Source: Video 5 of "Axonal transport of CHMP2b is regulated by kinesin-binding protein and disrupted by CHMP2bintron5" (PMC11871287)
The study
The authors film fluorescently tagged CHMP2b, an ESCRT-III protein that helps form multivesicular bodies for protein degradation, in axons of cultured rat hippocampal neurons (about 14 days in vitro). They compare the normal protein with CHMP2b-intron5, a C-terminally truncated form that causes inherited frontotemporal dementia.

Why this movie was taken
The mutation is autosomal dominant, so normal and mutant proteins were expressed together in the same neurons. Per the label, normal CHMP2b carries EGFP (green) and the mutant carries mCherry (red); overlap appears yellow. (The printed caption gives EGFP for both; the label and main text say mCherry for the mutant.) No drug treatment is stated. Single merged panel, spinning-disk confocal, live, a stretch of axon typically 100-300 µm from the cell body; which end faces the cell body is not marked. One frame every 4 s for 4 min; clock at lower right in min:s. No scale bar in the frames.

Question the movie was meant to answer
When both forms are present in one axon, where is each found, and how, if at all, do the labelled spots move?

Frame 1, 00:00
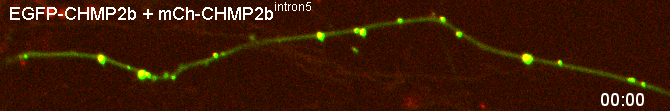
This axon carries a degradation pathway over a long distance: endosomes take in worn membrane proteins, ESCRT-III buds them into internal vesicles, and the resulting multivesicular bodies fuse with lysosomes. From other work, CHMP2b cycles between a soluble cytosolic pool and polymers on endosomal membranes, and the ATPase VPS4 binds its C-terminus to pull those polymers apart. CHMP2b-intron5 lacks that VPS4-binding end, so it is expected to linger on membranes and could trap normal CHMP2b with it. Kinesin and dynein can carry such endosomes along microtubules, so the movie tests whether the two forms share structures and whether those structures travel.

At the start, normal CHMP2b is both dispersed through the axon shaft and concentrated in more than a dozen unevenly sized puncta, probably endosomes or clusters of them, though protein aggregates are possible. The mutant joins it in many of these, most clearly the largest, while its shaft signal is weaker. In the enlarged punctum the two signals overlap but are offset; the neighbouring punctum shows a similar offset, so channel misalignment is likelier than separate domains. The mutant therefore has not excluded normal CHMP2b from these sites. One frame cannot show whether they are moving or stalled.

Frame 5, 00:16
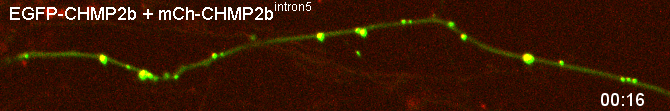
CHMP2b-bearing structures move along the axon in short runs, probably pulled by motors, and so far only the smaller ones do so; the largest stay nearly in place. Near the axon's bend, one punctum advances within 4 s and then pauses. By 00:16 two puncta lie there: a fainter one at the pause site and a brighter one displaced back toward the starting point. Either an endosome divided or two that were too close to resolve came apart. Its two neighbours advance in steps, whereas puncta in the cluster farthest along the axon shift the opposite way, regroup and spread out. This stop-and-go, two-way movement fits kinesin and dynein acting on endosomes better than diffusion or whole-axon drift.

Before it separates, the paired punctum shows both signals through its run, so the mutant probably rides with normal CHMP2b and does not immobilize every carrier. The signal offset keeps the same orientation whichever way puncta move, supporting misalignment. The large puncta's stillness may reflect clustering or tethering, but 16 s cannot distinguish stalling from pausing.

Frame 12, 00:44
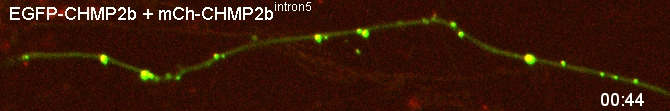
The trio of CHMP2b puncta farthest along the axon comes apart, and each punctum moves on its own. The one nearest the bend leaves first and runs toward it, mostly between 00:16 and 00:28. Its neighbour follows, making its main step from 00:20 to 00:24, while the third hardly moves. Both travellers stop by 00:32, then slip slightly back. With a nearly stationary punctum beside them, axon drift cannot explain these runs. Dynein or kinesin pulling then pausing probably can, but the unmarked axon polarity leaves the motor uncertain.

One large assembly takes in a visitor: a small carrier parked beside the mass in the axon's dip until 00:24 runs up to it by 00:28 and can no longer be resolved at 00:32, so it has docked, fused or merely overlapped.

All three of the distant trio carry mutant signal alongside normal CHMP2b, running or parked, so mutant-bearing carriers can still be transported. Small puncta near the bend shift both ways, whereas the largest have now stayed essentially in place for 44 s. Long pausing, tethering or bulky clustering could explain that; because small carriers with both forms move, the mutant's presence alone does not.

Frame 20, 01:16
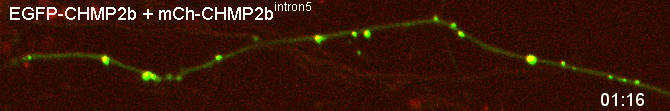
Two CHMP2b carriers that had run toward the bend now go back the way they came, slowly creeping toward the third punctum, which hardly moves beyond slight axon drift. They cover similar distances with nearly constant spacing, stepping between 00:48 and 00:56, pausing until 01:00, then creeping on. From about 00:52 the second trails a faint companion on its bend side, resolved by 01:08, which keeps pace while the second dims: probably one punctum dividing, or two uncoupling. Matched motion by three could mean one moving track, a physical link, or local sliding of the cytoskeleton; independent motors would match this well only by chance. The two bright ones still show some mutant signal, so carrying it does not prevent reversal.

A small carrier also emerges from the dip mass, on the side where one entered earlier, is distinct from 01:04 to 01:12, and is back against it by 01:16, so contact there need not mean fusion. Before the bend, a punctum steps away from its larger neighbour between 00:56 and 01:00 and parks. Small puncta converge by 01:04 into one spot in a short spur beside the apex, by docking, fusion or overlap. The largest puncta have stayed put for 76 s, making tethering or bulky clustering more likely than a brief pause.

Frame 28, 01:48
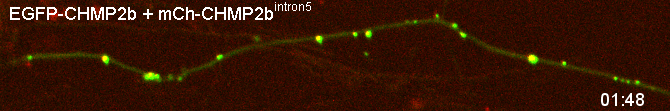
A CHMP2b carrier just past the bend goes out and back, probably under motor pull. It leaves its neighbour between 01:20 and 01:28, parks until 01:40, returns beside it by 01:44, then edges away again. The neighbour holds its place, so axon drift cannot explain this. The shuttling carrier shows mutant signal throughout, adding to evidence that mutant-bearing carriers can run, pause and reverse. Opposing motors or a loose tether would both fit.

On the other side of the apex, faint puncta emerge from 01:20 and lie farther from it by 01:44, while a spot stays in the apex spur. If those leaving are among the ones that converged earlier, their meeting was overlap or docking, not lasting fusion.

The large assembly in the axon's dip stays there, but its main body and small neighbour close into an elongated mass, supporting a cluster of several structures over a single tethered endosome. In the distant group, the two creeping puncta edge onward, and the faint companion of the second keeps its place between them, slowly drawing clear. Three carriers moving at one pace favours a shared moving track or a link over separate motor decisions.

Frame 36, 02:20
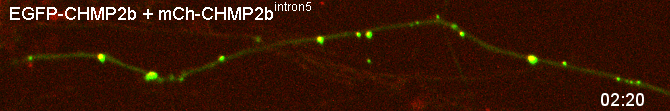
One of the large CHMP2b assemblies begins to creep, so being large and rich in mutant does not rule out movement. The assembly before the dip holds until 01:52, then edges away from the dip, mostly between 02:00 and 02:16, and stops. The small punctum farther along that end and the mass in the dip do not follow it, so drift of the whole axon cannot explain this. Both signals travel together with the familiar offset. The slow creep probably reflects weak or opposed motor pull on a bulky or loosely anchored load, though local cytoskeletal sliding is possible. It weakens the earlier idea that the large assemblies are simply tethered.

Past the bend, the shuttling carrier repeats its trip: out by 01:52, parked until 02:00, back by 02:04. Returning twice to its neighbour favours a loose tether or local track limit. In the dip, the elongated mass becomes compact by 02:16, through closer packing or fusion. The distant group steps onward by 01:52, then nearly stops.

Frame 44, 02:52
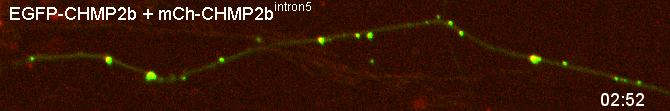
The large CHMP2b assembly before the dip reverses: after near-stillness it moves back toward the dip, mainly between 02:36 and 02:40, then slows. The dip mass and the small punctum beyond it stay put, so whole-axon drift cannot explain this. Both signals travel together, so even a bulky, mutant-rich structure can move both ways, probably through opposed motors or local cytoskeletal sliding.

The large assembly past the bend is visited by a small carrier. A bulge appears on its bend side at 02:40, a separate small punctum with both signals stands there at 02:44, and by 02:48 a bulge lies on the far side instead. Probably one carrier slipped past or across the assembly, although a different one could have emerged beyond it.

In the distant group, three carriers, the leader and the two faint ones behind it, step together toward the bend between 02:24 and 02:28 and largely return by 02:52, while the last one holds. This again favours a link or shared moving track.

Past the bend, the pair separates differently: the inner carrier steps toward the apex at 02:24, drifts back by 02:36 and leaves again by 02:52, while the outer holds still. Across the apex, a faint carrier steps toward it until 02:36 and parks.

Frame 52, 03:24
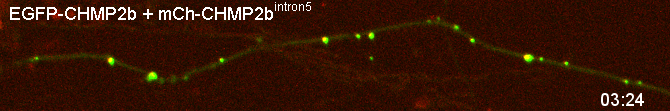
A small CHMP2b carrier parts from the far side of the large assembly past the bend, first standing clear at 03:04, almost touching again until 03:16, then left behind as the main body steps toward the bend by 03:24. Because a similar small punctum stood on the assembly's other side at 02:44, this is probably a visitor that crossed and left, which makes the assembly look like a loose cluster or docking site; division of an endosome remains possible. The small carrier holds both forms: its mutant signal is faint but clear of background, and its mutant-to-normal ratio is only slightly below that of its similar-sized neighbour.

Nearer the bend, the outer carrier of the pair moves farther out between 03:00 and 03:08 and then nearly stays there. Its partner waits beside the apex from 02:56, then runs outward after 03:16. Because both now travel, a tether between a shuttler and a fixed neighbour looks less likely.

In the distant group, the leading carrier catches up with the two faint ones, and all three appear as one spot by 03:08. This argues against a rigid link between them; docking, fusion or overlap could explain it.

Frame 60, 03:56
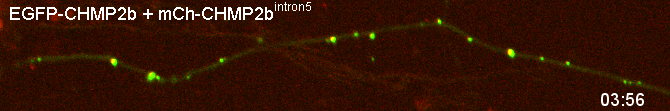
The large CHMP2b assembly past the bend travels toward the apex, its longest run so far. It holds until 03:40, then advances by 03:44 and again by 03:56, leaving its small neighbour parked. Normal and mutant CHMP2b travel together, so a bulky load containing both can still be transported; net motor pull probably overcame drag or a loose anchor.

The pair nearer the bend stays uncoupled: the inner carrier slips back, then runs to the apex and overlaps the small spot there by 03:56, while the outer one makes a shorter net move. On the other side of the bend, a larger punctum creeps steadily toward its neighbours while the bright one beyond them stays put, so local drag or weak motor pull fits better than axon drift.

In the distant group, the spot formed by three carriers resolves into two from 03:44, so at least part of that meeting was overlap or docking rather than lasting fusion; whether the third has fused or is merely hidden cannot be told. A small punctum beside the dip mass at 03:56 may have split off or moved in from nearby, like the earlier carriers that came and went there.

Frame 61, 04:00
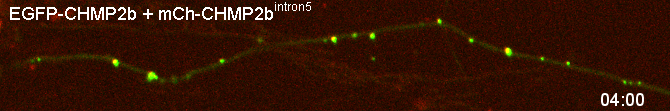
The large CHMP2b assembly past the bend takes another step toward the apex by 04:00. The small carrier between it and the apex slips slightly the opposite way, narrowing their gap, while the distant trio holds still. Axon drift cannot produce opposed moves, so separate motor pulls or local cytoskeletal sliding probably do. The assembly before the dip edges toward the dip, and the larger punctum on that side of the bend creeps on toward its neighbours, both only slightly.

Over four minutes, normal and mutant CHMP2b mostly share puncta that run, pause and reverse, including bulky ones. In this axon the mutant therefore neither displaces normal CHMP2b nor freezes every structure carrying both. This differs from cultured neurons in which structures carrying labelled mutant almost never moved along dendrites (PMC6262218); the compartment or the added normal protein could explain that. Much of the motion is short and back-and-forth, with little net travel. Large puncta also stay put in the study's control movie of normal CHMP2b alone, so stillness by itself does not reveal a mutant effect, and the movie does not show whether these structures still mature or degrade cargo.

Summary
CHMP2b probably cycles between a pool in the axon cytosol and ESCRT-III polymers on endosomes, which motors move along microtubules. At 00:00 normal CHMP2b fills the shaft and marks more than a dozen puncta. Mutant CHMP2b-intron5 joins it in many of them, most clearly the largest. Small carriers ran, paused and reversed from the start. Two distant ones ran toward the bend by 00:44 and crept back by 01:16, joined by a faint companion that separated from the second; all three repeated the trip together later (02:24 to 02:52). Past the bend, first the outer carrier of a pair shuttled out and back (01:20 to 02:04), then the inner one shuttled toward the apex. Large assemblies stayed nearly still for the first 76 s or more while small carriers came and went: one joined the dip mass by 00:32, one left it briefly around 01:08, and one appeared on both sides of the assembly past the bend (02:44 to 02:48) before parting by 03:04. The assembly before the dip crept away from it (02:00 to 02:16) and back (02:36 to 02:40); the one past the bend travelled toward the apex from 03:40. Neighbours that stayed put or moved oppositely argue against axon drift. Opposed motor pull, loose anchoring and local cytoskeletal sliding remain possible.

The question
Normal CHMP2b is in the shaft and in puncta; the mutant is mostly visible in those same puncta, with weaker shaft signal (00:00). Puncta carrying both forms make short, stop-and-go, two-way runs, often with little net travel (00:00 to 00:44, 02:20, 03:24). Even a large one moves (03:24 to 04:00), so the mutant does not freeze every carrier, unlike in dendrites of cultured neurons, where structures carrying labelled mutant almost never moved (PMC6262218). The movie answers the question partly. Sharing and movement are clear. In the study's single-protein control movies, large stationary puncta occur with normal CHMP2b alone and moving puncta with mutant alone, so neither feature is peculiar to the mixture. One axon per condition cannot show whether the mutant slows transport, and unmarked polarity leaves direction relative to the cell body unknown.

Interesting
Small carriers repeatedly meet and leave the large assemblies (dip mass, 00:28 and 01:04 to 01:12; past the bend, 02:40 to 03:04). The assemblies may be docking sites or loose clusters rather than single swollen endosomes. Confidence is moderate. Photoconverting the assembly or one carrier would show whether they exchange protein or only pass, and electron microscopy of the same site would show how many membranes lie there.

Three distant carriers repeatedly move together, yet later merge into one spot that partly separates again. A flexible link or a shared sliding track could do this; a rigid link is unlikely. Confidence in the coupling is moderate, in its cause low. Imaging labelled microtubules alongside the carriers, with dynein or kinesin inhibited, would separate these causes.

A punctum lies off the visible shaft, beneath the bright pair before the bend. It shifts farther from the shaft by 02:20 and stays there. It may occupy a thin branch or a neighbouring process, so CHMP2b carriers could enter fine side processes. Confidence is low. A membrane or cytosolic fill would reveal any process, and a dense-stack movie would show whether it connects to this axon.

